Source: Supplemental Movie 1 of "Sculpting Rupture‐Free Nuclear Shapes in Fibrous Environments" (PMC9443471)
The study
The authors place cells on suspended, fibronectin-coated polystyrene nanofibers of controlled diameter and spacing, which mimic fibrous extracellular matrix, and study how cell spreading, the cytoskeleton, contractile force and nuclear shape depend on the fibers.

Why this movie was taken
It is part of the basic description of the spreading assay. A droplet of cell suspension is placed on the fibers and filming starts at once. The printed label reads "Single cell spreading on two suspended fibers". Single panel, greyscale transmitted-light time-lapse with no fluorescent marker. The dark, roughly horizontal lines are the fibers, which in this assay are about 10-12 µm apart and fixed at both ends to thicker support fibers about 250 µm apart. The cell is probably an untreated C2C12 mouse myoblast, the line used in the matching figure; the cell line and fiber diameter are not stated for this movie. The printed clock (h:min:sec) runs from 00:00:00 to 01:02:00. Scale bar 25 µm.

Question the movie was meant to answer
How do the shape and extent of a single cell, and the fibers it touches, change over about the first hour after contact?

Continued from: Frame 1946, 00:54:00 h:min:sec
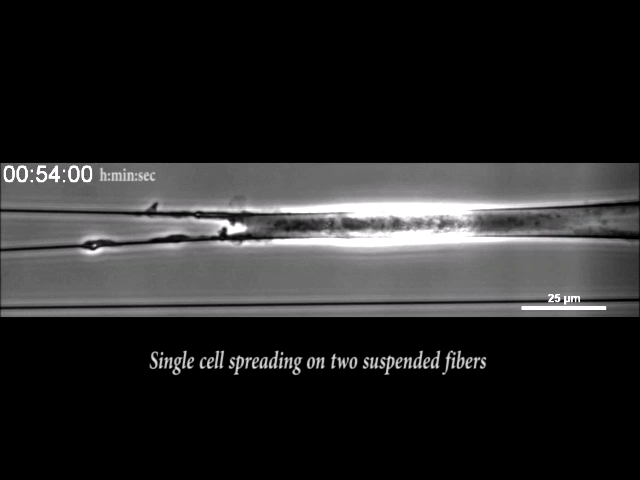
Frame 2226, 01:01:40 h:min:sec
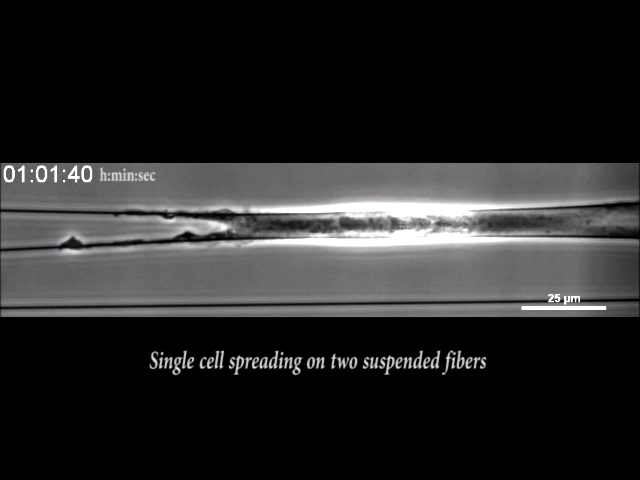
The cell incorporates the crowded folds into its advancing sheet and extends both arms again. The knobs facing each other at the free edge merge into it by about 00:57:50, without visibly closing a separate bridge across the open gap. The jagged notch becomes a smooth arc, which advances about 5 µm in total, mostly by 01:00:20. The folds probably supply membrane for this filling, while tension smooths the edge. Tiny bright spots behind it from 00:57:50 could be fluid-filled vesicles enclosed by ruffles, though local refraction is an alternative.

The lower arm gains about 6-7 µm, mostly by 00:57:50, then its tip rears into a wedge and stalls. The upper arm finally extends past its wedge, which rounds into a knob and drifts about 4 µm toward the body; the lower fold moves about 3 µm. This again fits forward protrusion on fibronectin alongside retrograde flow.

The flanks stay tall and the inward fiber bend holds: after an hour, the cell remains loaded but incompletely flattened.

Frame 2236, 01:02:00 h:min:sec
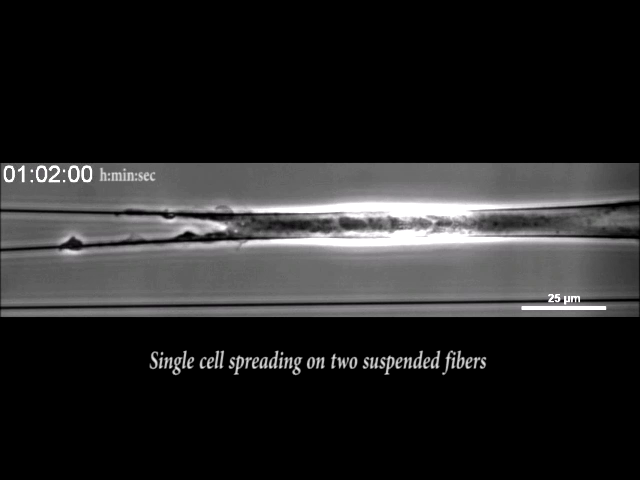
The cell ends the hour still reworking loosely held membrane, with no measurable spreading in these 20 s. Beside the free edge, the low bump on the upper fiber opens within 10 s into a faint, rounded outline about 2-3 µm off its outer side, then becomes a more compact dome. Such rapid reshaping fits a thin actin-driven ruffle curling back, though a bleb remains possible. A short spike also becomes clearer below the lower fiber, and by 01:02:00 a faint flap rises into the gap some 17 µm behind the lower tip, so protrusive activity is not confined to the tips.

The lower tip's wedge, the upper tip and the free edge hold position; the tall flanks and inward fiber bend are unchanged. Over the hour, a sphere has become a long cell anchored on two fibers: it extends where ligand exists, fills the gap more slowly, and probably sustains a modest contractile pull.

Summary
The cell, probably a C2C12 myoblast, can bind only along two fibronectin-coated strands, so it spreads by sending an arm along each fiber in both directions and then filling the gap between them. It starts as a 20 µm sphere and shows probable first engagement at 00:02:10, gripping corners by 00:04:30 and recognisable protrusions by 00:05:20. Tip-to-tip span reaches about 41 µm at 00:08:20 and 113 µm at 00:31:10. Restless flaps, probably actin-driven, persist where they lie along ligand and fold back elsewhere; a bridge between two arms lasts only about a minute (00:40:40-00:41:50). The body follows later: the concave free edges advance in phases, notably 00:16:50-00:23:40, and a thin lamella appears at one end by 00:46:50.

The fibers bend inward almost from first engagement, probably under myosin-driven pull. Their spacing beside the cell is steady at about 13.3 µm until 00:02:00, then falls to about 12.2 µm by 00:08:40, 9 µm by 00:23:40 and roughly 8 µm by 00:31:10. It holds until about 00:46:00, drops by a further 0.7-0.9 µm by 00:51:00 as the lamella spreads, and then stays level to the end. The central flanks stay tall throughout.

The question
The movie answers this clearly for early shape and fiber response, and partly for final extent. A sphere (00:00:00) becomes a short, four-cornered body (00:08:20), then a long cell with deep concave ends (00:31:10), and finally a partly filled strap with one pair of arms still in view (01:02:00). Measured span rises more than fivefold by 00:31:10; later it probably exceeds 160 µm, but the opposite end is faint and reaches the field edge. The fibers start straight, are already about 1 µm closer by 00:08:20 and end roughly 6 µm closer. One unlabelled cell gives neither the force nor the molecules producing it.

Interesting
1. Neighbouring arms advance, stall and shorten independently (00:31:10-00:53:50), suggesting local control of protrusion. I am confident of the behaviour, less so of the cause. Imaging Rac activity and paxillin in each arm, or inhibiting Rac optogenetically in one, would test it.

2. Membrane knots move toward the body while tips advance, and some merge into the free edge by about 00:57:50. They may ride retrograde actin flow and supply membrane for gap filling. The movement is clear; the mechanism and supply role are guesses. The flaps that feed them may be coiling around the strands, as C2C12 ruffles do on similar fibers (PMC10497540). Light-sheet imaging of actin and membrane, with and without Arp2/3 or myosin II inhibition, would separate these.

3. Pull rises in phases: gradually with spreading from the first minutes, level for about 15 min, then a second step while the lamella bridges one end. In fibroblasts on fibronectin-coated pillars, traction is low during fast spreading and jumps when it ends (PMC2581916), so two-fiber spreading may couple protrusion and load more continuously. The time course is clear here; the comparison, and the lamella as cause of the second step, are guesses from one cell. Tracking fiber deflection in many cells, with fibers of different stiffness and myosin inhibition or washout, would test it.

